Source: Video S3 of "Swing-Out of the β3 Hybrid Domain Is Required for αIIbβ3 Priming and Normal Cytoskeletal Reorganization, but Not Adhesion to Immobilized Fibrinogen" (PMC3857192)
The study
The authors engineered pairs of cysteines into αIIbβ3 to create a disulfide bond between the αIIb β-propeller and the β3 hybrid domain, intended to limit the outward swing of the hybrid domain. They expressed normal or mutant receptors stably in human HEK293 cells and tested ligand binding, adhesion and cell behaviour on fibrinogen.

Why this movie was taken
It follows live HEK293 cells expressing the mutant 321/358 (αIIbK321C/β3E358C) after they are added to a cover-glass chamber slide pre-coated with 20 µg/ml fibrinogen, at room temperature. Companion movies show cells with normal αIIbβ3. Single panel, differential interference contrast (DIC), 20X objective, no fluorescent marker; grey relief shading is optical contrast, not a label. Images were taken every 2 min for 1 h (31 frames). No clock, scale bar or label is visible in the frames seen; the scale is not given.

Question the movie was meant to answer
How do the shape and edges of cells carrying this mutant receptor behave over time on a fibrinogen-coated surface?

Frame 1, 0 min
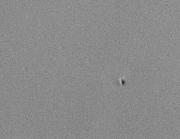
The system is a human HEK293 cell meeting immobilised fibrinogen through αIIbβ3, the platelet integrin it has been engineered to carry. In normal αIIbβ3, ligand binding at the head is coupled to an outward swing of the β3 hybrid domain. That swing favours the high-affinity state and separates the legs, so the cytoplasmic tails can recruit talin and kindlin, link to actin and signal through Src and Rho-family GTPases. Cells with such receptors typically attach, push out filopodia and lamellipodia, and flatten. The 321/358 cysteine pair is meant to tie the β-propeller to the hybrid domain and restrict the swing. The movie therefore asks whether a restrained receptor can still hold a cell on fibrinogen, and whether it can still drive edge protrusion and spreading.

At the start, the fibrinogen surface is essentially bare: no spread cell, lamella or protruding edge can be made out. The one object with strong DIC relief is small and compact, and it could be debris or a small rounded cell. Most cells are probably still sinking through the medium above the focal plane, so the empty surface says nothing yet about the mutant's adhesiveness. It gives a baseline before contact.

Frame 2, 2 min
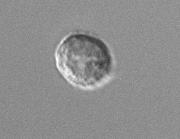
A rounded HEK293 cell is now in view at or near the fibrinogen, so the test of the mutant receptor can begin. It probably settled by gravity, although the small object seen earlier has also gone from its place, so a shift of the field could have brought the cell in. That object was far smaller than this cell, so it was more likely debris than a rounded cell.

The cell keeps the shape of one in suspension, where cortical actomyosin tension holds the membrane round. Its outline is compact and nearly smooth, its granular cytoplasm fills the body to the rim, and no thin lamella surrounds it. A faint uneven fringe on one side and a blurred stretch of edge opposite could be tiny protrusions, a shallow bleb or out-of-focus curvature.

Its presence does not yet prove integrin-mediated attachment. A round shape this early would also be expected with normal αIIbβ3, so it says nothing yet about the restrained hybrid domain.

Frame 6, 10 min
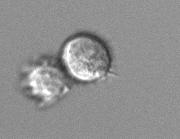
The first cell has begun to probe the fibrinogen but has not spread. Short spikes, probably actin-bundle filopodia, already stand on the rim away from its new neighbour at 6 min, close to the edge that looked blurred at 2 min, so that blur may have been an early protrusion. By 10 min a longer thin spike projects from the same side. The body stays round with no lamella, so cortical tension still dominates. The cell has barely moved since 2 min, which fits weak attachment but could also be simple resting.

A second cell settled beside it by 6 min with a knobbly surface, either blebs or membrane folds kept from suspension. These became coarser ridges by 8 min, and by 10 min ragged projections reach outward from its free side. Over those 4 min it also swings about 15° around the first cell, the first sign that it is loosely held. The focus shifted at 10 min, so basal projections may have been exposed rather than newly grown, and the first cell's apparent shrinkage is unreliable.

If these projections are filopodia, the restrained receptor does not prevent early edge activity, though HEK293 cells' own integrins could contribute.

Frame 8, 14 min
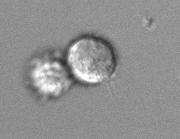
The first cell is remodelling its filopodia quickly without turning them into a lamella. The single spike at 10 min gives way by 12 min to a small cluster of spikes and a loop-like fold on the same part of the rim. By 14 min most of the cluster is gone, leaving faint, straight threads that point in a new direction. This turnover within 2 min fits actin bundles growing, bending and retracting. Retraction fibres are less likely, because the cell has not backed away from that side. The rest of the rim stays smooth and the body round, so any adhesive signal is local and too weak to overcome cortical tension.

The second cell loses its distinct ragged projections and looks rounder and knobbly, so they were not stable footholds, although defocus could hide basal ones. The two cells shift slightly relative to each other, which suggests they are loosely held. The restrained receptor is compatible with probing so far, but slow spreading at room temperature cannot yet be excluded.

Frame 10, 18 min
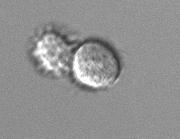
The second cell swings partway around the first while staying beside it, so its hold on fibrinogen is too weak to fix it in place. The pair's axis turns by roughly 35-40° in 4 min with little change in spacing. A field shift could move both cells but could not turn the pair, so this strengthens the earlier suspicion of loose attachment. Cell-cell adhesion, perhaps through HEK293 cadherins, probably keeps them together, while fluid flow or uneven edge traction could supply the push.

The second cell's free surface is knobbly and ragged again, with small rounded projections more like blebs or folds than a lamella. By 18 min a tapered process appears to bridge toward its neighbour.

The first cell's threads have gone by 16 min, replaced by a thin crescent on the same rim that shrinks by 18 min: perhaps a brief ruffle or narrow lamella, though relief shading could exaggerate it. Its body stays round, so probing has still not become spreading.

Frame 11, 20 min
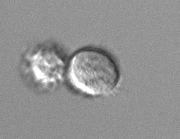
The first cell loses some of its round symmetry but still does not spread. Its body becomes mildly oval, with the long axis running roughly toward the rim that has been probing. There the crescent gives way to a short fringe of fine spikes. Filopodia at this rim may be gripping fibrinogen and pulling the cortex outward, but uneven cortical contraction or a roll of a loosely held cell would also change the outline. With no flat lamella and smooth edges elsewhere, any adhesive signal still looks local.

The second cell reverses, swinging back by roughly 10° around its neighbour with little change in spacing, so it is rocking rather than orbiting and neither cell seems firmly anchored. Both also move the same way, and that shared part could be field drift. The tapered process between them is no longer visible; it probably retracted or folded into the contact, so it was not a lasting bridge. The second cell remains knobbly and blurred, without a spreading edge.

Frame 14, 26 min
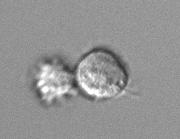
The first cell keeps renewing filopodia on the same rim and now sends one farther over the fibrinogen, yet still does not spread. The short fringe becomes a small tuft of spikes by 22 min, then fine, longer threads by 24 min. By 26 min a straight process reaches about a third of a cell diameter outward, probably an actin bundle, beside a narrow pale fringe. The oval shape noted at 20 min did not build progressively: the body rounds again, then bulges slightly toward this rim, perhaps from local traction or cortical rearrangement. Persistent local probing without a broad lamella suggests that adhesive signalling remains too limited to overcome cortical tension, though a slow start is still possible.

The second cell swings another 15° or so around its neighbour, mostly after 24 min, so it remains poorly anchored. Its knobs change size and position, consistent with blebs or folds, though focus varies. Both cells also shift together toward the probing side, which could be field drift rather than migration.

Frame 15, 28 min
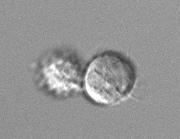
The first cell rounds up again and takes back about a third of its longest process, so the last probe did not become a spreading edge. The bulge toward the probing rim is gone and the outline is nearly circular, which fits cortical tension overriding weak local traction. The straight process is replaced by a shorter, splayed set of spikes, and faint ones now also appear farther around the free rim. Filopodial probing may therefore be widening, although a focus change, also suggested by crisper cytoplasmic detail, could have exposed spikes already there.

Both cells shift again toward the probing side, and the process tip moves less than the rim behind it. A shortening, partly anchored filopodium could be pulling the pair, but field drift plus retraction would look the same.

The second cell reverses once more, swinging roughly 10° back around its neighbour with little change in spacing, so it remains loosely held. Its separate knobs merge into blurred ridges, probably remodelled folds or blebs seen out of focus.

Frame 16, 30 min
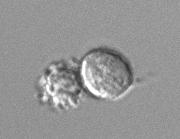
The first cell sends filopodia out again from its probing rim, so the rounding at 28 min was only a pause. The short splayed spikes are replaced by faint threads reaching about half a cell diameter over the fibrinogen. They extend well past the earlier tips, so new actin-bundle growth is more likely than retraction fibres alone, though refocusing may have revealed part of their length. The rim draws out into a blunt corner where they emerge, beside a narrow pale band that could be a ruffle or small lamella. This fits local traction, but the body stays compact.

The cell has also shifted slightly away from that side, which weakens the idea that a shortening filopodium was steadily pulling the pair.

The second cell changes direction again and swings roughly 20° around its neighbour, so it still lacks firm anchorage. In sharper focus, it shows separate knobs and stubby finger-like projections, probably blebs or folds; their apparent merging at 28 min was probably mostly defocus.

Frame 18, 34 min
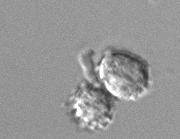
The contact between the two cells becomes a site of large protrusion. By 34 min a stout, blunt, smooth-sided process, about two-thirds of the first cell's diameter long, extends from the junction, where only a small knob stood at 32 min. It is far too thick for a filopodium. A pressure-driven bleb-like lobe or a folded membrane sheet is more likely. Its base is hidden in the junction, so either cell could have made it, and a drifting fragment cannot be excluded.

The first cell's activity is no longer confined to one rim. Its long threads have largely gone by 32 min, when small knobs and spikes line much of its edge. By 34 min its outline is more angular, with a narrow fringe. Cortical remodelling has probably widened, though refocusing contributes, and the body still has not flattened.

The second cell swings nearly 30° farther the same way around its neighbour, and both shift toward the probing side. That shift could be drift, but the rotation shows anchorage remains weak despite vigorous edge activity.

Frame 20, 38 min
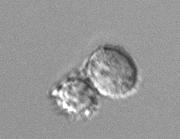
The cells withdraw the large protrusion at their contact, so it was not the start of spreading. By 36 min the stout process has shrunk to short, curved lobes beside the junction, and by 38 min only small knobs and a thin pale border remain. These remnants lie along the first cell's rim, so that cell was probably the source, and a drifting fragment is less likely. Shrinkage within minutes fits a bleb-like lobe pulled back by actomyosin, or a membrane sheet folding back, though part may have left focus.

The first cell loses its angular outline and becomes nearly circular. A few short spikes remain at 36 min but are hard to find at 38 min, and only a narrow fringe is left. Cortical tension again prevails over weak adhesive signalling.

The second cell barely turns before 36 min, then reverses and swings back roughly 10° around its neighbour without separating. Its free surface stays knobbly and now bears a pointed projection. Both cells also shift together, perhaps through drift, so the pair still lacks firm anchorage.

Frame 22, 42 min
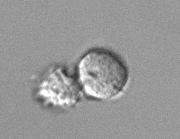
The first cell now shows almost no edge activity. The knobs and pale border left at the contact at 38 min are gone by 40 min, and its free rim is smooth and nearly round at 42 min. Any signal from the restrained receptor is therefore not sustaining protrusion in this cell, although a focus change could hide basal filopodia.

The second cell keeps swinging back the same way, by roughly 15° over these 4 min and without slowing. Its centre moves slightly away, and a notch opens at the junction, so the cell-cell contact has probably narrowed without breaking. At 40 min it blurs far more than its neighbour, which suggests it sits at a different height or rolled. By 42 min it is angular and ridged, probably from folds or cortical contraction, with no flat lamella. The pointed projection is no longer distinct; a faint speck beyond that side could be its tip or debris.

Both cells also shift together, perhaps by drift. Neither shows firm anchorage or spreading.

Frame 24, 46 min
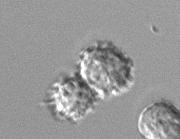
The first cell switches from quiet to active across its whole surface, so the calm at 42 min was only a pause. Its rim is still smooth at 44 min, but by 46 min short knobs and stubby projections line nearly all of it, probably blebs, folds or short filopodia. Focus may reveal some of them, but a newly arrived third cell keeps a fairly smooth edge in the same frame. Roughening all round suggests cortical remodelling rather than traction at one adhesive site, and no flat lamella appears.

The second cell reverses again, swinging roughly 20° around its neighbour, and the junctional notch closes, so their contact has probably broadened while its hold on fibrinogen stays weak. Fine spikes, probably filopodia, lengthen from its free side.

The third cell, in view by 44 min, bears a long thin process that is gone by 46 min. It shifts by about a quarter of a diameter relative to the pair, which field drift cannot explain, so it too seems loosely held, perhaps still settling.

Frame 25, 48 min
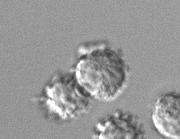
The first cell replaces its widespread surface activity with one broad protrusion. Most of the knobs that lined its rim at 46 min are gone, the body is smooth and nearly round again, and a blunt flap about half a cell diameter wide now stands off the free rim, roughly a quarter-turn from the contact. Its strong relief suggests a raised ruffle or flattened bleb-like lobe rather than a thin, adherent lamella. Local actin assembly or cortical pressure could produce it, so the restrained receptor does not prevent broad protrusions, although the body has not flattened. A focus change may account for some of the smoothing.

The second cell turns back, by somewhat less than 10° around its neighbour, so its hold on the surface remains weak. Its fine spike persists and moves with it rather than fixing it in place.

A knobbly fourth cell has appeared, while the presumed third cell shifts away from the pair. It was probably pushed or carried by flow, which again fits loose attachment.

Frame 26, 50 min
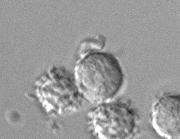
The first cell's broad protrusion is folding rather than flattening onto the fibrinogen. By 50 min the blunt flap has become a bent, hook-like lobe, joined to the rim mainly at one end, with a small knob at its free tip. A gap now separates much of it from the body. That fits a raised ruffle curling back or a bleb-like lobe deforming, and argues against an adherent lamella, though sharper focus may reveal part of this shape. The body beside it stays smooth and round, with only a narrow pale fringe elsewhere.

The second cell swings another 10-15° around its neighbour, its fine spike still travelling with it. Its surface resolves into ridges and fingers, probably membrane folds and microvillus-like projections.

The fourth cell, also bristly, moves roughly a quarter of a diameter toward the first and now appears to touch it. The third stays put but shows short spikes on one side. Cells are therefore clustering while edges remain active, still without spreading.

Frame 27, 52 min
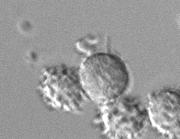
The first cell curls its raised lobe tighter while sending out a new filopodium, so it keeps protruding without gaining a spreading edge. The hook at 50 min is now a compact C-shaped curl on a narrow base, and its free tip has swung back away from the rim it overhung. That mobility supports a free ruffle or bleb-like lobe rather than a fibrinogen-bound lamella. A thin, straight process about a third of a cell diameter long now stands where the tip had been. It is probably a new actin bundle, though a retraction fibre left by the lobe is possible. The body stays round.

The second cell turns only about 5° around its neighbour, its slowest recent swing, and its fine spike is gone. The fourth cell keeps nearly the same position beside the first, within a few degrees, and knobby material seems to bridge their contact. The gap between the third and fourth cells closes, and the third cell's surface looks more ridged, though focus contributes. Cell-cell contacts are thus growing while anchorage to fibrinogen still looks weak.

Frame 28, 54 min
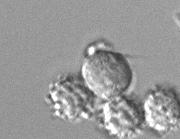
The first cell folds its raised lobe back against itself instead of laying it onto the fibrinogen. The C-shaped curl becomes a low, rounded cap hugging the rim, which fits a ruffle collapsing or a bleb-like lobe being drawn in by cortical contraction. The straight process at 52 min is gone, and a longer, fainter thread, over half a cell diameter, now runs nearly tangentially from farther around the free rim. It is probably a new filopodium, though the old one may have pivoted. The body stays compact, with only a narrow pale fringe.

The second cell reverses and swings roughly 15-20° around its neighbour, so its slowing at 52 min was a turning point, not anchorage. It moves toward the fourth cell, which slides slightly the other way, and their ragged surfaces now nearly meet or touch. This rearrangement suggests cell-cell contacts hold the cluster better than fibrinogen holds each cell. The third cell, now in clearer view, is also knobbly and unspread.

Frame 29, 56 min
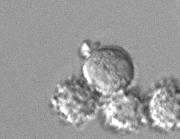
The first cell pulls its folded lobe back into a compact remnant, so its broadest recent free-rim protrusion, like the one at its contact at 34 min, never became a spreading edge. The cap that hugged the rim at 54 min is now a stubby knob at one end with a much smaller bump beside it. Cortical contraction has probably drawn in a bleb-like lobe, or a ruffle has crumpled. The tangential thread is no longer visible and the pale fringe fades, so little else is protruding, though focus may hide thin processes. The body remains round.

The second cell swings roughly another 10° around its neighbour, while the fourth barely turns. Ragged material bridges the second and fourth cells close to the first, but a clear notch separates their outer sides, so any contact is narrow. Projections from the fourth cell also seem to reach the third. Persistent grouping without flattening still fits cell-cell contacts outlasting weak anchorage to fibrinogen; the other cells' shared shift could be drift.

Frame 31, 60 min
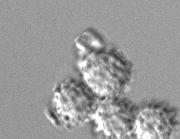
The first cell pushes out a broad lobe again from the remnant left at 56 min, so that collapse was only a pause. The stubby knob lengthens into a smooth tongue by 58 min. By 60 min it is a blunt, rimmed lobe roughly half a cell diameter wide, while ridges and knobs roughen the body. Growth over minutes fits an actin-driven ruffle or a large bleb-like lobe; its strong relief and narrow base still argue against an adherent lamella.

The third cell closes on the fourth and swings about 10° around it, so their contact tightens. The second cell hardly turns, perhaps because its broadening contact with the fourth restrains it. The rod beside it was separate at 58 min, so it is probably debris, not a filopodium.

After an hour, edges remain active but no cell here has flattened. This fits a restrained receptor that permits protrusion without stable spreading. Slow spreading at room temperature is an unlikely full explanation, because many normal-receptor cells in the companion movies flatten within about 4-8 min of settling and a late one within 20 min, although one there stays round. Endogenous integrins could still drive the edge activity.

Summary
ΑIIbβ3 normally couples fibrinogen binding to hybrid-domain swing-out, leg separation and signalling to actin, which drives spreading; in CHO cells, clasping its transmembrane segments together severely impairs spreading (PMC4305291). Here the 321/358 disulfide is intended to limit the swing. The fibrinogen was essentially bare at 0 min, and rounded cells arrived from 2 min. The first cell repeatedly extended and withdrew probable filopodia, mainly from one rim, between 6 and 30 min. A stout lobe rose at its contact with the second cell at 34 min and was gone by 40 min. After a quiet spell, its surface roughened at 46 min, and a broad lobe formed at 48 min, curled, shrank by 56 min and regrew by 60 min. The second cell rocked around it through swings of about 10-55°, reversing near 12, 18, 26, 28, 36, 42, 46 and 52 min, then stopped turning from 56 min as it met the fourth. Four cells ended clustered and compact. Cortical tension probably outweighed weak adhesive signalling, while cell-cell contacts held better than the substrate.

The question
The cells keep active edges but do not spread. Fine spikes and threads come and go (6-30 min), and larger lobes rise, fold and withdraw (34-40 and 48-60 min), yet no cell shows a broad, flat lamella even at 60 min. Continued rocking suggests loose attachment, although adhesion was not measured. In the companion movies many normal-receptor cells that are round at 8 min are flat by 12-16 min, and one late cell spreads by about 24 min, so slow room-temperature spreading does not readily explain the first cell's hour without flattening. The defect is not absolute: in the other 321/358 movie two cells have a partly flattened skirt, one staying almost fixed in place while round neighbours roam. Nor is roundness unique to the mutant, since one normal-receptor cell also stays round. The movie thus fits a restrained receptor failing to support stable spreading. With so few cells, late arrival of the third and fourth, and possible protrusion through endogenous integrins or independently of adhesion, the cause is not settled here.

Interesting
1. The first cell's lobes recur without becoming adherent (34, 48-60 min). They could be blebs refilled by pressure or actin ruffles lacking adhesion. I am confident of the cycle, but not of the mechanism. Imaging F-actin and membrane in 3D, with myosin II or Arp2/3 inhibition, would separate them.

2. The second cell rocks around its neighbour, reversing every few minutes, which argues against constant flow alone. Cell-cell adhesion may exceed substrate adhesion. I am moderately sure, because a group of round mutant cells also wanders and turns in the companion movie. Cadherin blocking, a flow-free chamber and comparison with normal-receptor cells would test this; soluble fibrinogen bridging receptors should also be checked.

3. Smooth round cells can turn bristly within 2 min: the first does so at 32, 46 and 60 min, smoothing in between, and the third by 52-54 min. Two round cells in the other mutant movie also roughen, one smoothing again, and a bristly cell appears among normal-receptor cells, so this is probably not specific to the mutation. Cortical contraction, contact or changing cell health could cause it. My confidence is low, because focus varies. Z-stacks of isolated and touching cells, with viability and receptor-level staining, would help.

